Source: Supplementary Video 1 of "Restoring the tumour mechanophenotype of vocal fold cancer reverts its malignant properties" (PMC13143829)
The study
The authors use patient-derived vocal fold cancer cell lines from an early, mobile-stage tumour (T1, UT-SCC-11) and an advanced, fixed-stage tumour (T3, UT-SCC-103) to ask how extracellular matrix and mechanical conditions affect cell behaviour.

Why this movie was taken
It is part of a proliferation assay in which T1 and T3 cells are seeded as single cells on hydrogels of different stiffness or on plastic. This movie shows T1 cells on the softest gel, 0.5 kPa, coated with collagen I and fibronectin (10 µg/ml each). About 10,000 cells were seeded per well of a 24-well plate, and medium was changed every second day. No drug or fluorescent marker is mentioned; the single panel is a greyscale transmitted-light view from an Incucyte ZOOM, ×10 magnification, one image every 2 h for 116 h. Each time point seems to be repeated over several video frames. No clock or scale bar is visible. Thin curved lines cross the background; the paper does not say what they are.

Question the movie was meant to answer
How do T1 cells behave on a very soft matrix-coated gel over several days, in shape, position and number?

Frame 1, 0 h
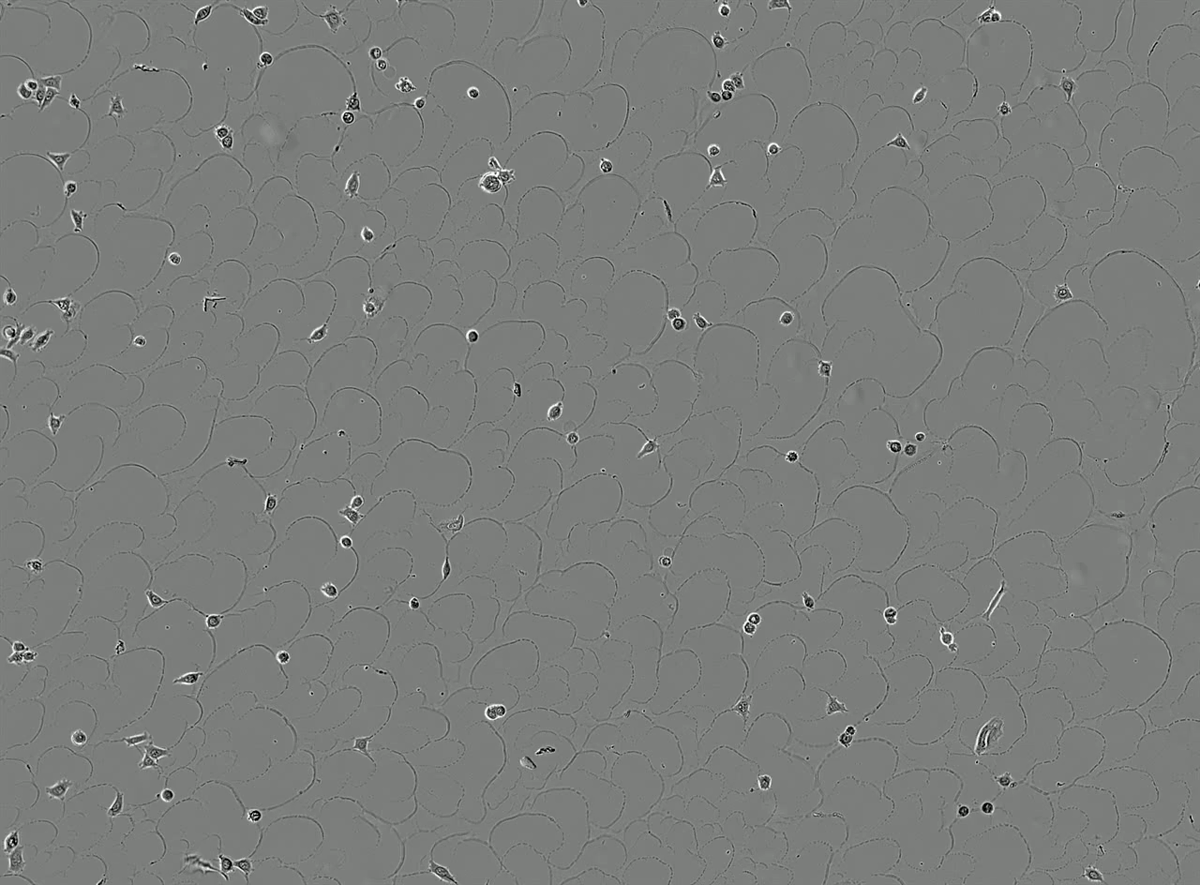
These are UT-SCC-11 cells, squamous carcinoma cells from an early vocal fold tumour that had left the fold mobile. Epithelial cells like these normally grip collagen I and fibronectin through integrins, pull on them with actomyosin, and spread when the substrate resists. They also bind one another through cadherin junctions. A 0.5 kPa gel yields under the pull, so in many other adherent cells adhesions stay small, spreading is limited and growth signals such as YAP weaken. The movie tests whether these cells can still spread, move, join and multiply with ligand present but little stiffness to pull against.

At the start, roughly a hundred cells lie scattered, mostly as singles with some pairs and small groups, leaving most of the matrix bare. Many remain round and refractile, so they are barely spread, while others are angular or spindle-shaped with short pointed processes, showing that adhesion and protrusion have begun. Imaging therefore probably started some time after seeding. Touching pairs could be recent daughters, incompletely separated cells or chance neighbours; one frame cannot say. The curved lines are probably creases in the soft gel. Several cells sit on them, which may reflect trapping or preferential attachment, but motion is needed to judge.

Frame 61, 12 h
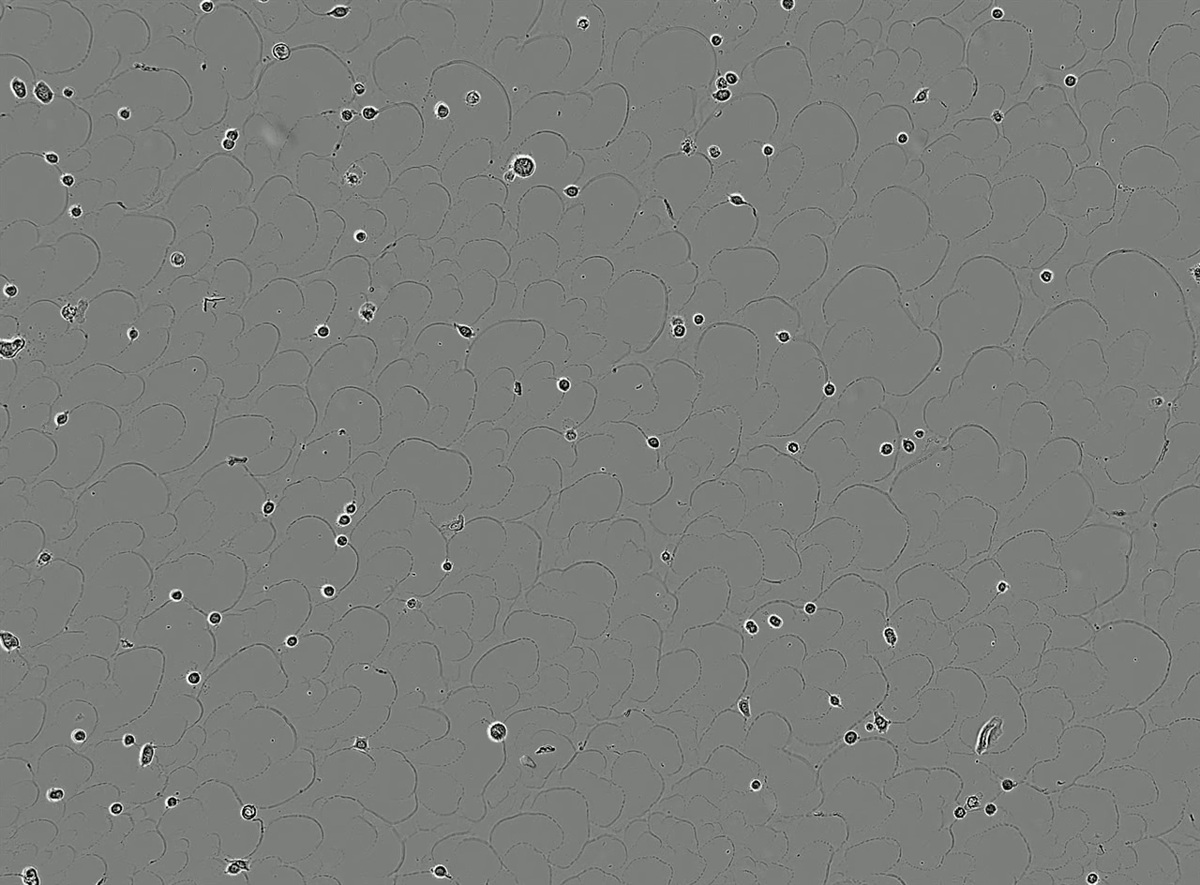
The cells are losing their spread shapes instead of building on them. Most of the angular and spindle cells pull in their processes within the first 2 to 6 h and stay round and refractile, so the earlier reading of attachment getting under way needs correcting: those shapes were mostly transient. Mitosis would not explain so many cells rounding together and staying round for hours. Probably actomyosin contraction now outweighs adhesions that the yielding gel cannot reinforce, though a disturbance when imaging began could contribute.

Neighbours also draw together. The group near the upper left edge condenses into two compact bodies, and a touching pair in the lower centre becomes one smooth round outline by 2 h. Cadherin-based compaction is likely, but fusion or engulfment cannot be excluded.

A few cells turn granular and ragged, probably dying. Others shift only short distances, some with a pointed process, so motility persists weakly. No clear growth in number is visible.

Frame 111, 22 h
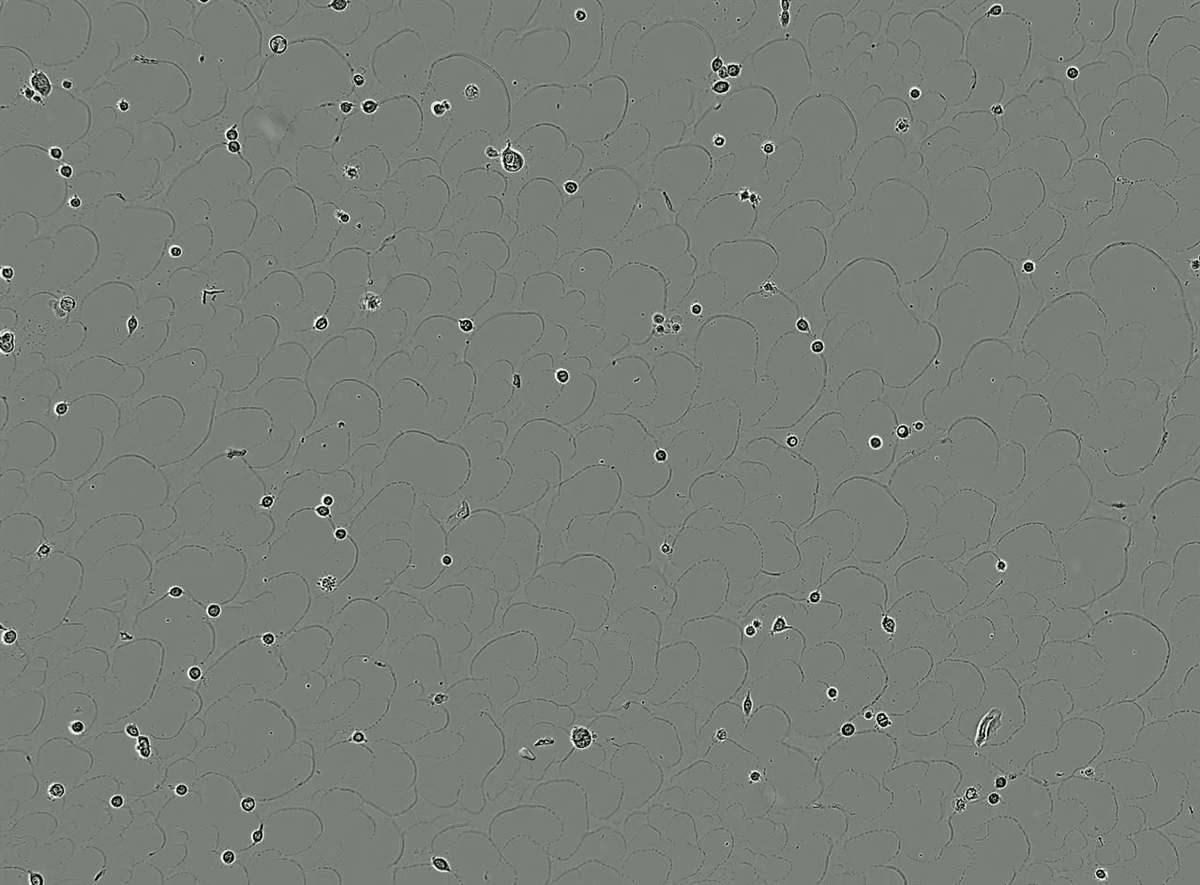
The cells remain in a state of weak grip, and over these ten hours losses are easier to see than growth. Most survivors stay round and move only a cell diameter or two, many still on the creases. A round cell beside the left-centre trio breaks into a granular, blebbed cluster between 17 and 19 h and never recovers, which fits apoptosis. Poor integrin anchorage (anoikis) is a plausible trigger, untested here.

Contact still draws cells together: the two compact bodies at the upper left merge into one irregular clump by 22 h, probably through cadherin adhesion. The large round body in the lower centre travels several diameters, reversing direction, so it is probably loosely held and drifting rather than crawling. It ends rough and granular, through blebbing or because it contains several cells.

Spreading is not lost for good, since one round cell at lower right becomes angular by 22 h. A cell that appears double at 19 h looks single again at 21 h, so division is unproven. Number shows no clear rise.

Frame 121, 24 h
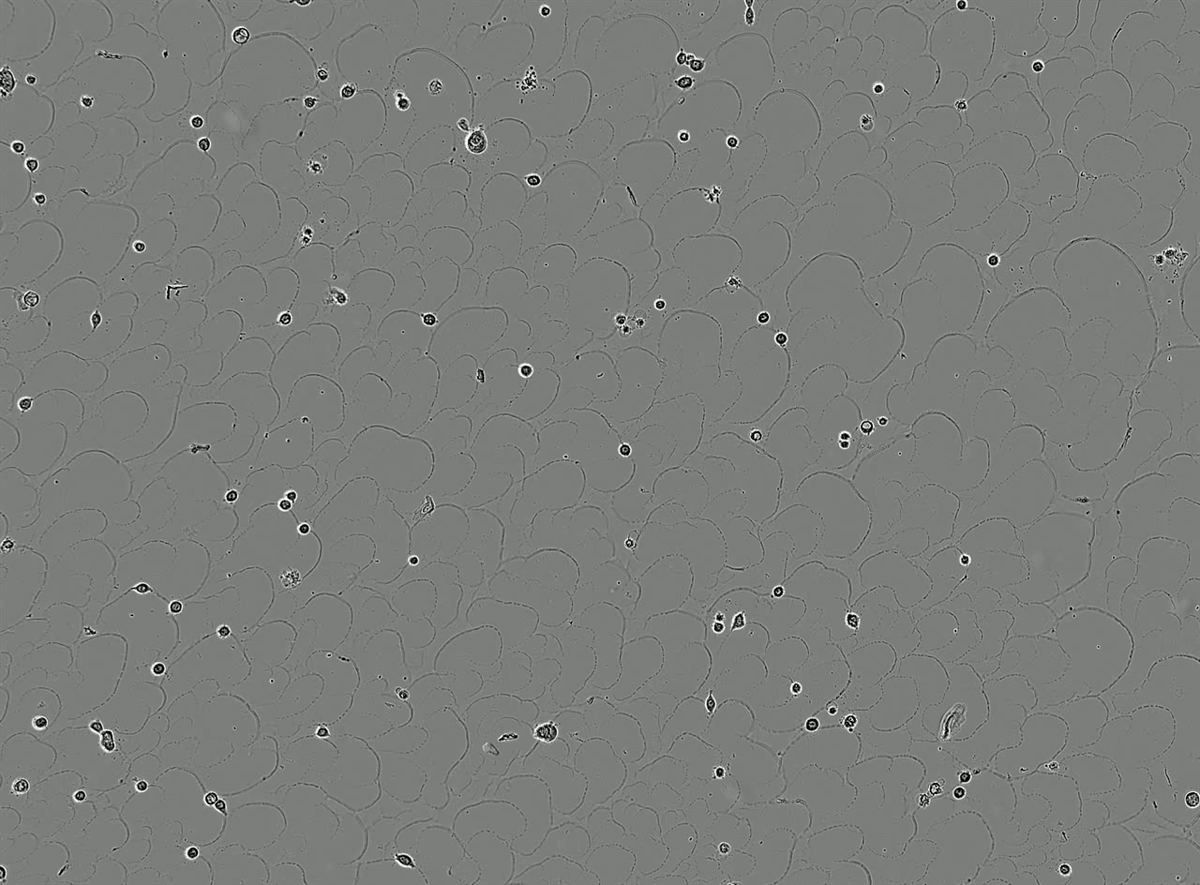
The best sign yet that these cells can divide on the soft gel comes in this interval. A lone round cell right of centre, beside a larger neighbour, becomes two smaller, similar bodies in close contact, which fits cytokinesis. One time point cannot exclude fragmentation, and an earlier apparent doublet reverted, so both halves must persist.

Contacts form and break. A touching pair at upper left separates by nearly two cell diameters as its upper partner loses its process and rounds. At lower left a spindle cell closes on a round neighbour until they touch. Another cell advances along a crease. The field and creases shifted together, so only motion relative to them counts, and adhesion looks weak but still workable. A round cell on a lower-left crease elongates into a spindle, so some grip is retained.

A blebbing cell in the upper left breaks into two ragged bodies, probably dying. Overall, division and loss seem roughly balanced, and number does not clearly rise.

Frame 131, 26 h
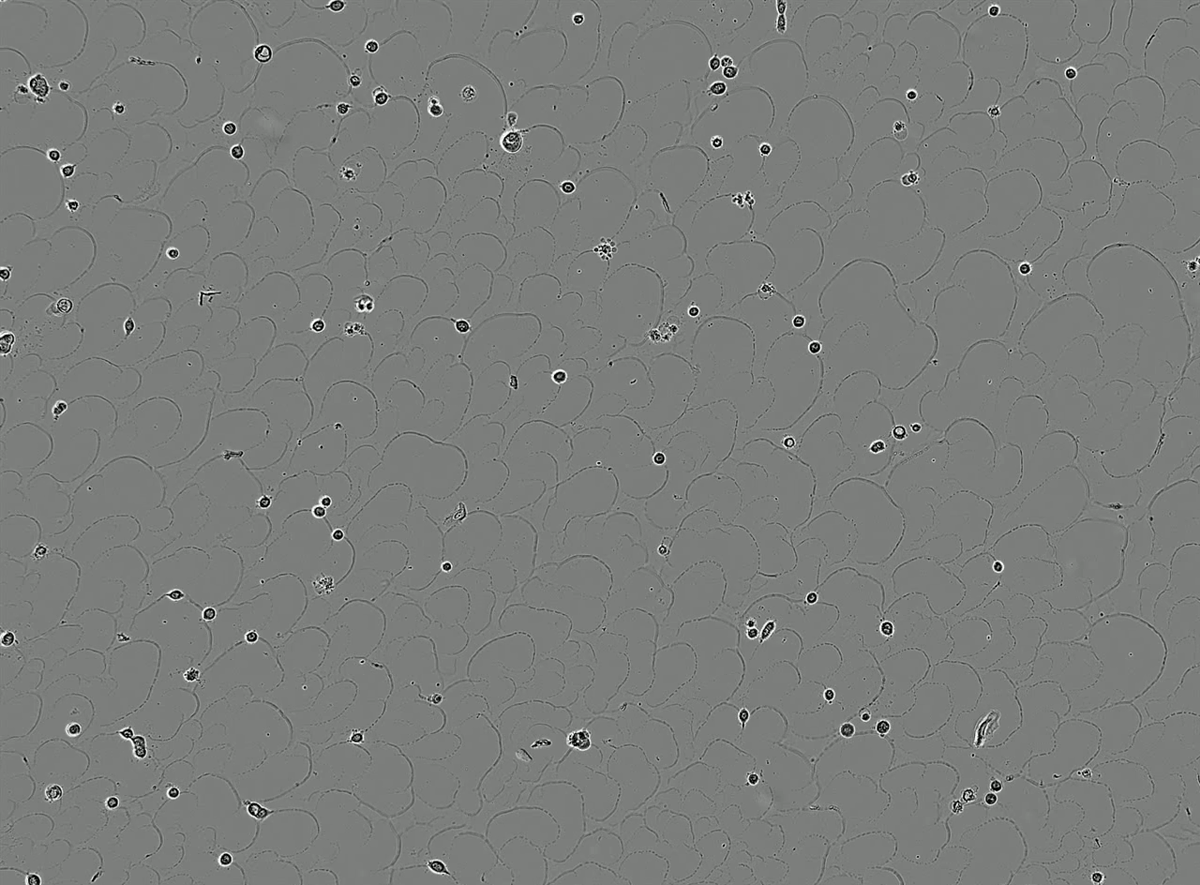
Death and poor anchorage are the clearest processes over these two hours. The last rounded cell in a dying cluster just above and right of the centre turns granular, leaving the group looking fragmented, which fits apoptosis with blebbing. Ragged remnants, including the two bodies noted at 24 h, vanish from their places, while others appear on previously bare matrix. Dying cells therefore probably lose adhesion and drift, so new granular clusters should not each be counted as new deaths. A round cell also appears in a bare area near the top, perhaps drifting in.

The presumed daughters right of centre now form one compact, bilobed body. That suits sisters re-adhering through cadherins, but incomplete division remains possible, so proliferation is still unproven.

Some survivors keep working adhesions. An angular cell beside a lower-centre pair elongates, and a round lower-left cell becomes spiky, while a cell lower right loses its angular shape. Spreading remains local and reversible, with no clear rise in cell number.

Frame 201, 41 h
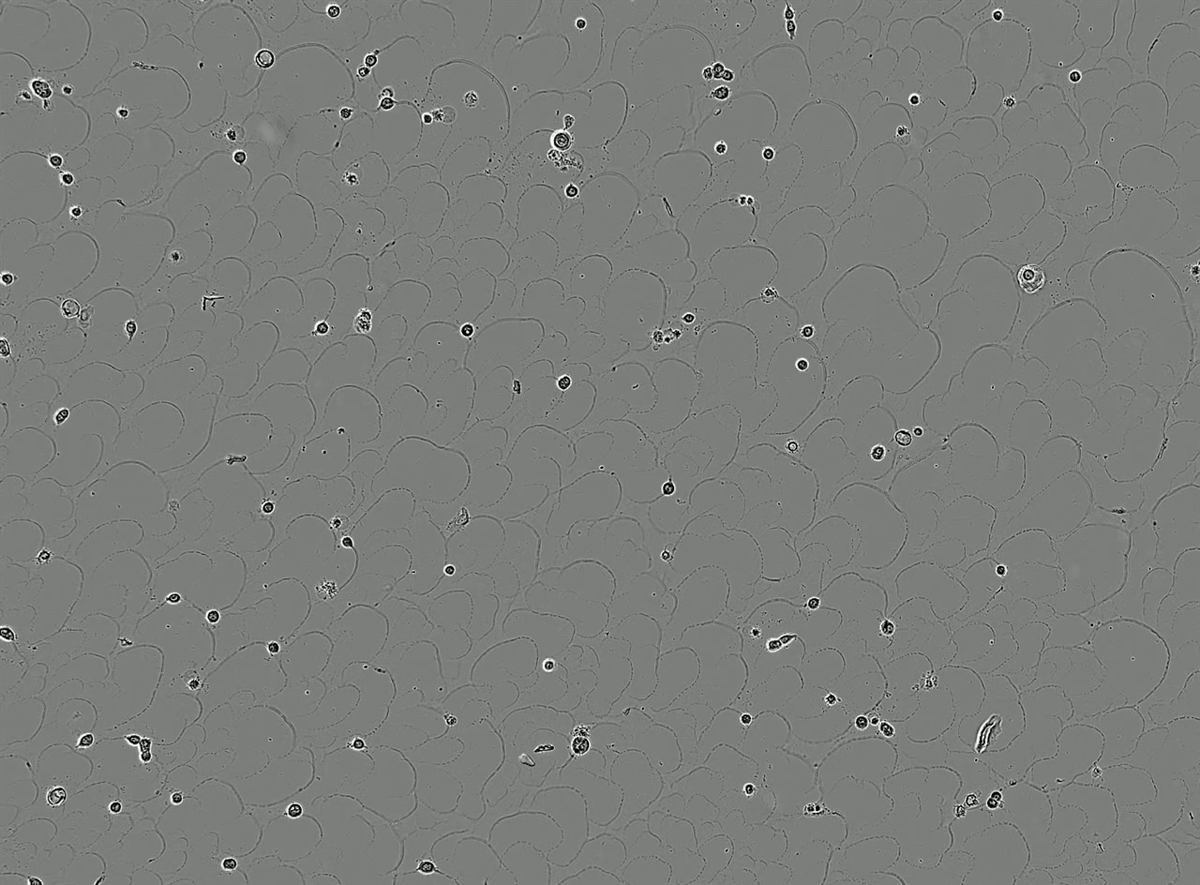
The cells are still surviving and interacting more than multiplying. A lone round cell near the centre splits into two equal bodies at 31 h but forms one compact body again by 33 h. Incomplete cytokinesis with re-fusion, or daughters packed tightly through cadherins, would both fit. The presumed daughters right of centre have likewise rounded into one body, so the 24 h case for completed division is weaker. At the top edge, by contrast, two spread, tapering lobes stay joined end to end by a narrow waist throughout. Some cells can therefore hold traction for many hours, though a persistent bridge between daughters and two cells adhering would look alike.

Dying material drifts and sticks to survivors. One granular cluster reaches the large upper-centre cell by about 36 h, then shifts around it to the opposite side, while that cell keeps its small partner. At the right, a pale vesicular ball wider than a cell settles against a round cell by 33 h and partly wraps it by 37 to 41 h. The cell stays distinct as a compact body inside the outline, so coating or early engulfment fits better than swelling of the cell itself.

Other spreading is brief: one central cell elongates around 31 h, then rounds. Other cells turn granular, and number does not clearly rise.

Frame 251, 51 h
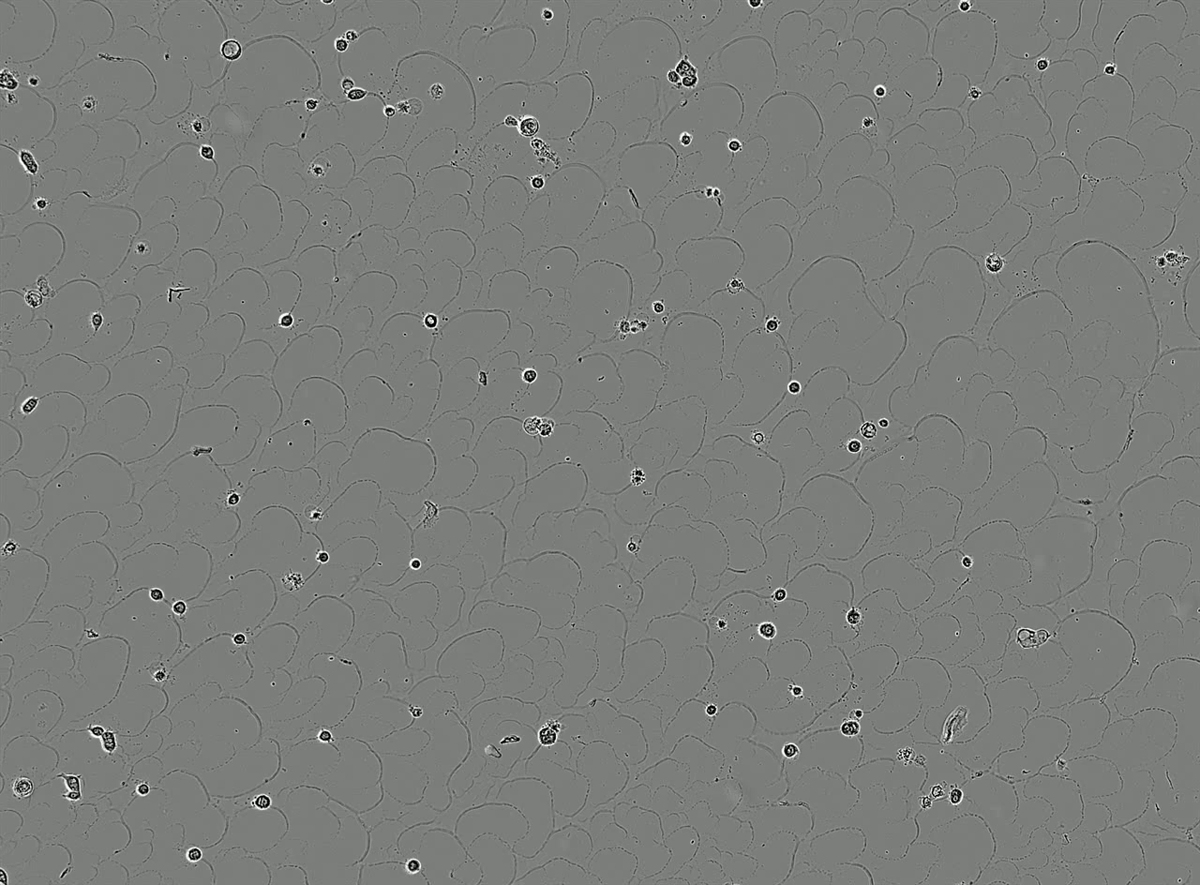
The surviving cells are gathering into compact groups, while one apparent division ends in death. Below the centre, a single rounded cell becomes a clean doublet at 49 h but a blebbing, granular cluster by 51 h. Death during or just after mitosis, or apoptosis that briefly looked like cytokinesis, would both fit. Doublets here are therefore poor evidence of proliferation.

Elsewhere contact outcompetes the gel. At the top edge, the two spread lobes still joined at 43 h shorten by 45 h and are one round body by 47 h; failed abscission, fusion or tight packing would all fit. A pair at upper left draws into one elongated body by 45 h, and the upper-centre cluster and a lower-right trio tighten. In the lower right-centre, two round cells that are separate at 43 h touch by 45 h and then move together by two to three diameters. At lower left, a cell travels several diameters to a neighbour, and by 51 h the two form an angular pair with short processes. Contractility with cadherin adhesion probably drives this.

A vesicular pair jumps about ten diameters between 43 and 45 h and moves on a little by 47 h before staying put, suggesting passive drift and re-sticking. At the right, the pale ball shrinks onto its cell by 49 h and the combined body looks granular at 51 h; coating, uptake and death all remain possible. Number still does not clearly rise.

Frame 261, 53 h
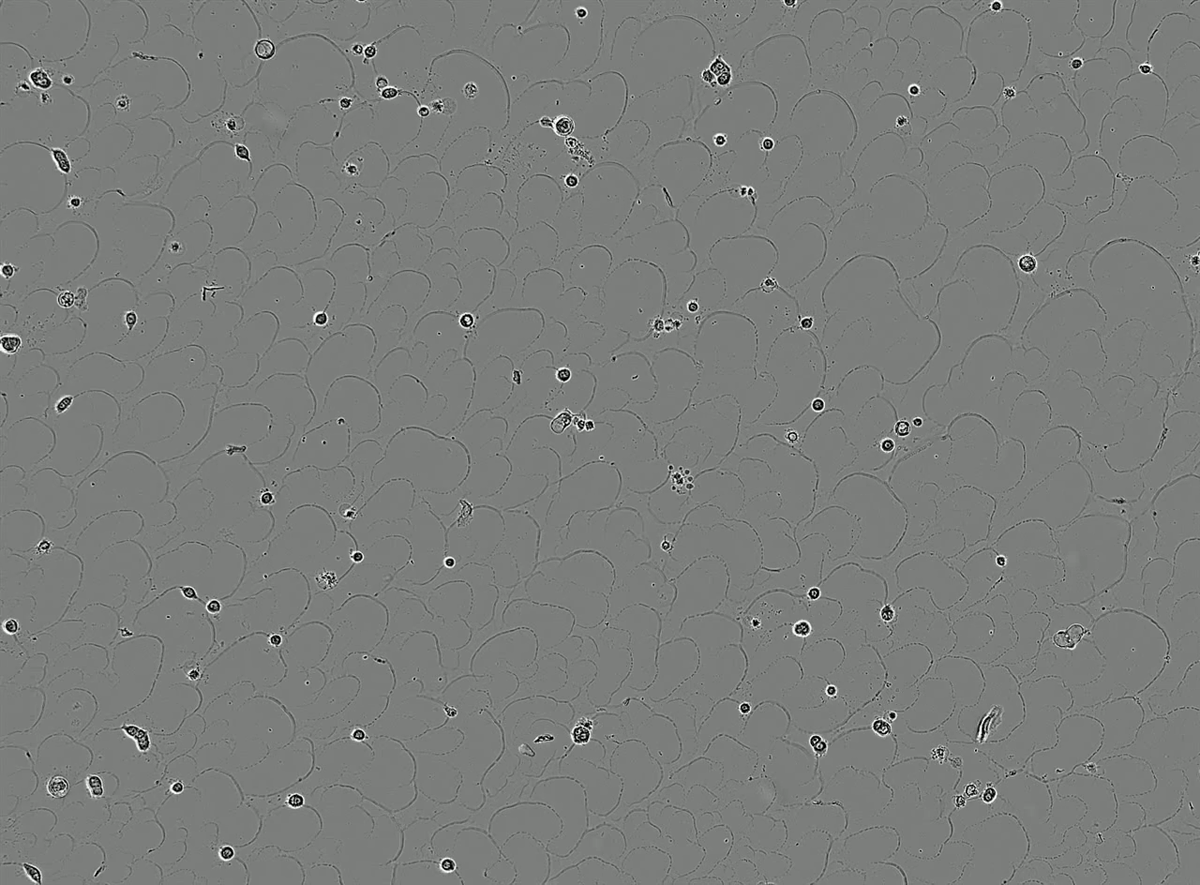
Apoptosis is now running to completion in some cells. The granular cluster below the centre, which followed the brief doublet at 49 h, loosens by 53 h into a ring of small separate vesicles. This fits fragmentation into apoptotic bodies and leaves no surviving daughters, though it cannot show whether cytokinesis came first. In the vesicular pair above it, one member breaks into small bodies while the other carries a large, pale blister, probably where failing membrane has swollen away from the cell body. At the right, in contrast, the granular body regains a smooth, round outline, which argues against its breaking up.

Living cells still contract when they meet. The angular pair at lower left pulls in its processes and becomes one smooth oval, so its spreading was brief. A round cell nearby draws out into a pointed shape, so some grip persists. In the lower right-centre, the two cells that met at 45 h look like one body at 51 h and two lobes again at 53 h. A bilobed outline here therefore comes from contact, and is not a sign of division.

The field has shifted, so cells appearing at the left edge are not added growth; number still shows no clear rise.

